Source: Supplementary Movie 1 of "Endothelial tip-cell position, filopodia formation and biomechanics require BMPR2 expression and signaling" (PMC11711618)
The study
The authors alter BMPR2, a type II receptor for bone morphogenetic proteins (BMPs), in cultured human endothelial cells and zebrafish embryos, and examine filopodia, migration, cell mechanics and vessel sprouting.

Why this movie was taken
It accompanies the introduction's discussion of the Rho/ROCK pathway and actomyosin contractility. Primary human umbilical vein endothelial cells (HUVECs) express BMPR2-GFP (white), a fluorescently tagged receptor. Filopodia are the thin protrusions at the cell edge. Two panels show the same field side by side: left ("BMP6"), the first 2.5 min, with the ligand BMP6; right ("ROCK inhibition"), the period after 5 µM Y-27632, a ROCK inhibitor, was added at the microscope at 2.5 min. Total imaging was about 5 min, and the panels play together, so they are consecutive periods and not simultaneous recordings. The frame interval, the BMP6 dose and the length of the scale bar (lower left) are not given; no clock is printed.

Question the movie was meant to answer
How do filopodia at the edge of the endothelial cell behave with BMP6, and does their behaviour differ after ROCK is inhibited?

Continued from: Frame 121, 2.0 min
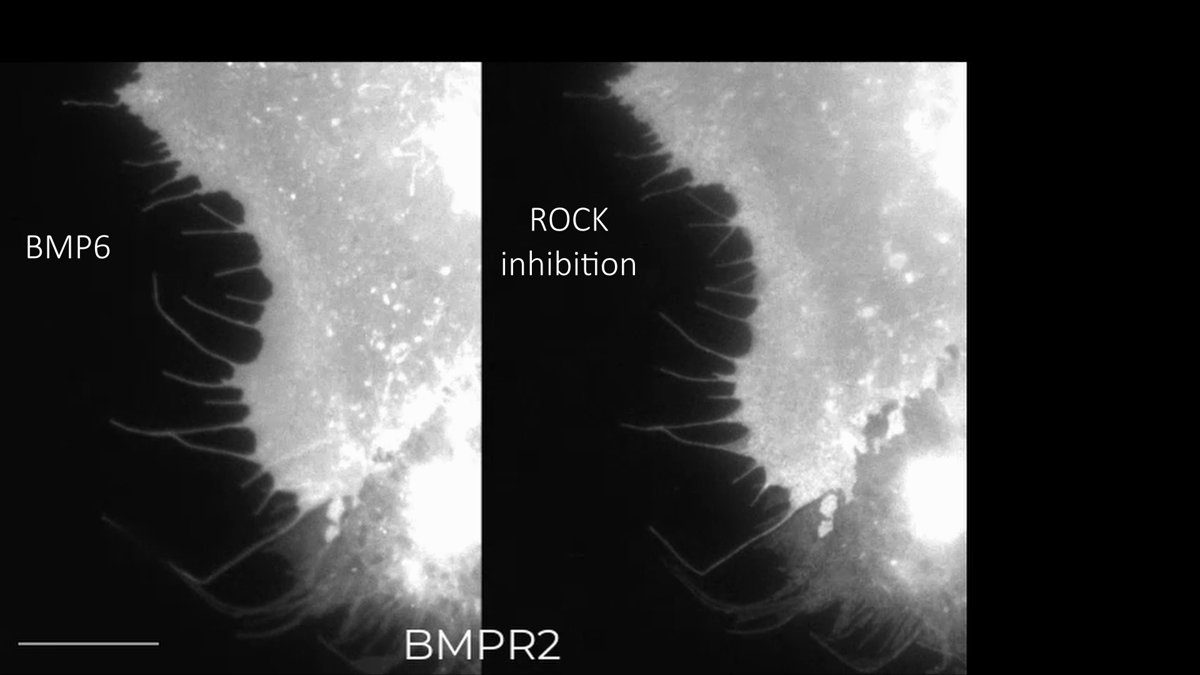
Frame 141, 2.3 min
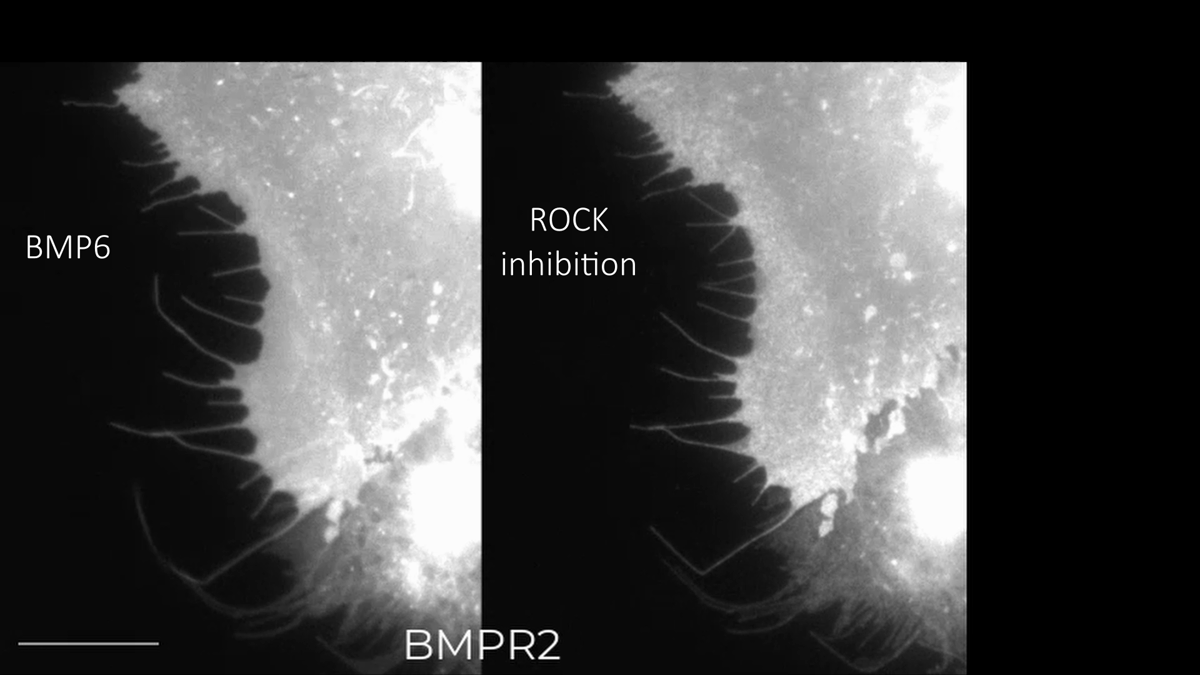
Under BMP6, the endothelial cell's kinked filopodium swings its free arm toward the concave edge. After fading, the arm comes back into focus as a smooth curve, while its kink and inner stretch stay fixed. Its length along the curve is slightly greater than before, so the arm has turned about its attachment while still growing slowly. The curve suggests a flexible bundle bent by fluid drag or by forces at its anchored end. The long mid-edge filopodium holds its sharp bend, so that posture has stabilised, perhaps because the tip has touched the substrate.

After Y-27632, the forked filopodium's tip draws back after its long advance, losing about a fifth of the arm beyond the fork, by retraction or tilting. If it is retraction, shortening does not depend on ROCK alone. The oblique mid-edge filopodium again swings clear of its neighbour and then meets it farther out, and a short upper filopodium keeps extending. The edge shows no clear sign of relaxation.

Under BMP6, scattered BMPR2-GFP puncta near the border now line up in a curved, tubule-like cluster. After ROCK inhibition the large compartment stays in place, as a tethered or slow endosome would.

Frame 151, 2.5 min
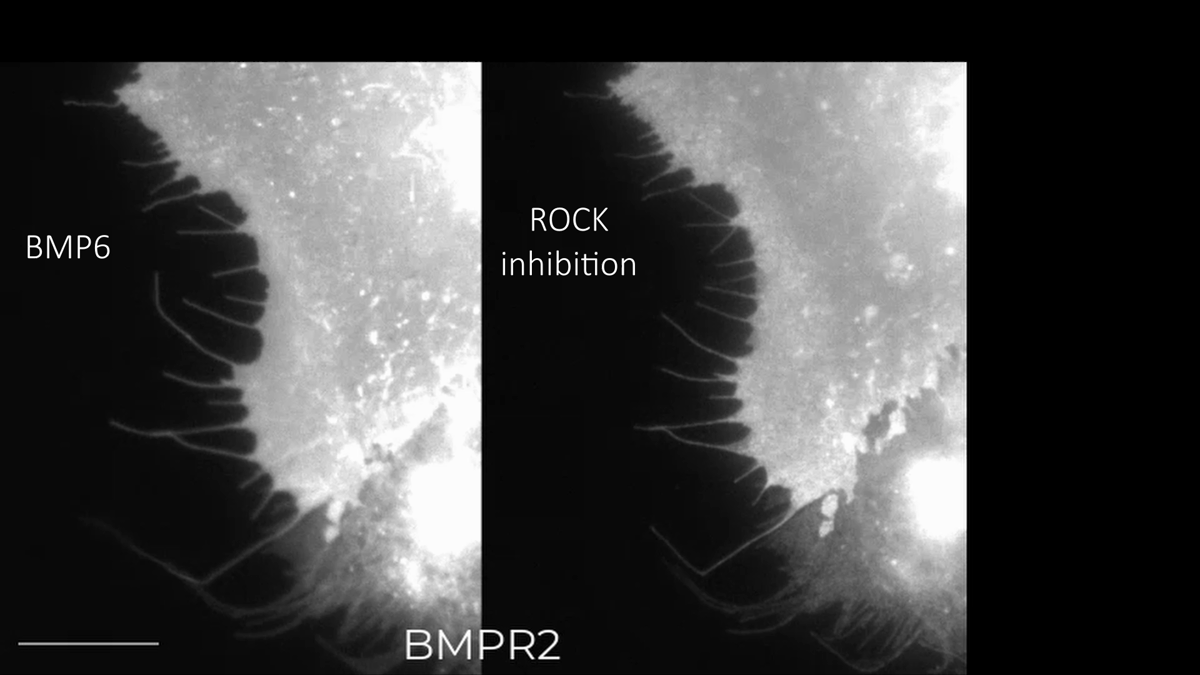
Under BMP6, the endothelial cell's kinked filopodium swings its free arm back away from the concave edge, straighter and fading toward its tip, while the kink and inner stretch stay fixed. The visible arm is now more than twice as long as at the start. Whenever the arm could be followed it was longer than the time before, whatever its direction, which fits steady tip assembly in a flexible arm pivoting on an attachment. The long mid-edge filopodium keeps its sharp bend, so that posture is holding.

After Y-27632, the faint oblique filopodium mid-edge once more no longer meets its neighbour's tip. It has shortened or tilted out of focus, so these meetings are touches rather than a lasting join. The forked filopodium's tip draws back again and has lost about a third of its outer arm, which makes retraction more likely, while the short upper filopodium is still extending. The edge keeps its shape, so no relaxation is visible about 2.5 min after ROCK inhibition. That may be early: in HeLa cells even a higher dose took up to half an hour to clear myosin II filaments (PMC6689027).

The large BMPR2-GFP compartment stays in place but looks less distinct in a slightly dimmer image, now surrounded by an arc of puncta. Small carriers may be gathering around a tethered endosome, although a focus shift could reveal the same pattern.

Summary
The endothelial cell keeps its filopodia by balancing actin assembly at their tips against retrograde flow, which myosin II helps to drive. Adhesions and cortical tension probably hold the concave edge between filopodial bases. Within each period, edge and bases hardly move.

Under BMP6, individual filopodia change steadily and independently. From 0.0 to 2.5 min several short ones lengthen, the forked one reaches farther out, the outermost loses about a quarter of its length and one mid-edge filopodium shortens. The long mid-edge filopodium grows until 1.7 min and bends sharply by 2.0 min. The kinked one's free arm swings about its kink while growing more than twofold. At the cell-cell border one opening appears, grows and closes by about 1.9 min; another persists.

After Y-27632, the outermost and long mid-edge filopodia stay still. The forked one extends until about 2.2 min, then retracts; the kinked arm grows, then draws back; a short upper one extends after 1.1 min; an oblique one swings on and off its neighbour. The edge shows no clear relaxation, and the gap widens only slightly, early on.

BMPR2-GFP compartments rearrange in both periods. Small puncta are mobile; under ROCK inhibition a larger compartment stays in place, brightens to 0.7 min and then fades to about its starting contrast.

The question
The movie answers partly. With BMP6, filopodia persist on stable bases, yet lengthen, shorten, bend and pivot individually. After ROCK inhibition several long filopodia stall, particularly the outermost and long mid-edge ones, but others still extend, retract and swing; the short upper one extends at least as fast as under BMP6. The largest difference lies between the panels: several filopodia are already much shorter when the Y-27632 period begins.

In HeLa cells, Y-27632 slowed elongation and retraction of filopodia growing along the substrate but apparently spared unattached ones (PMC6689027), which could fit this mixture. Here the difference cannot be assigned to ROCK: there is one cell, a fixed order of treatments, no vehicle addition and no unstimulated period. Attachment, focus or elapsed time could also quiet filopodia. The movie shows no clear loss of edge tension, and contractility was not measured.

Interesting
1. Between the last BMP6 image and the first Y-27632 image, the kinked arm and a short upper filopodium lose about half their length, the long mid-edge one about a third and the forked one about a quarter, while others keep theirs, and the cell-cell gap is wider. Unless time passed unrecorded, this outpaces any retraction within either period. The difference is clear, its cause unknown: rapid drug action, flow from the addition or an unrecorded interval. Continuous imaging through vehicle and drug additions would test it.

2. The kinked arm grows almost linearly under BMP6 while swinging, and its kink lies where it crosses the neighbour's filopodium; in the Y-27632 period the kink is clear of that filopodium and the arm stops swinging. Contact between the two filopodia may have formed the pivot. The growth is fairly certain, the contact a guess. Volumetric imaging of an actin marker with myosin X or VASP, and of talin or VE-cadherin at the kink, would test both.

3. The border opens and reseals under BMP6 within minutes, before ROCK inhibition. BMP6 raises permeability of HUVEC layers over hours by internalising VE-cadherin (PMC4732303), but without an unstimulated period these openings may be spontaneous. Imaging VE-cadherin before and after BMP6 would show which.

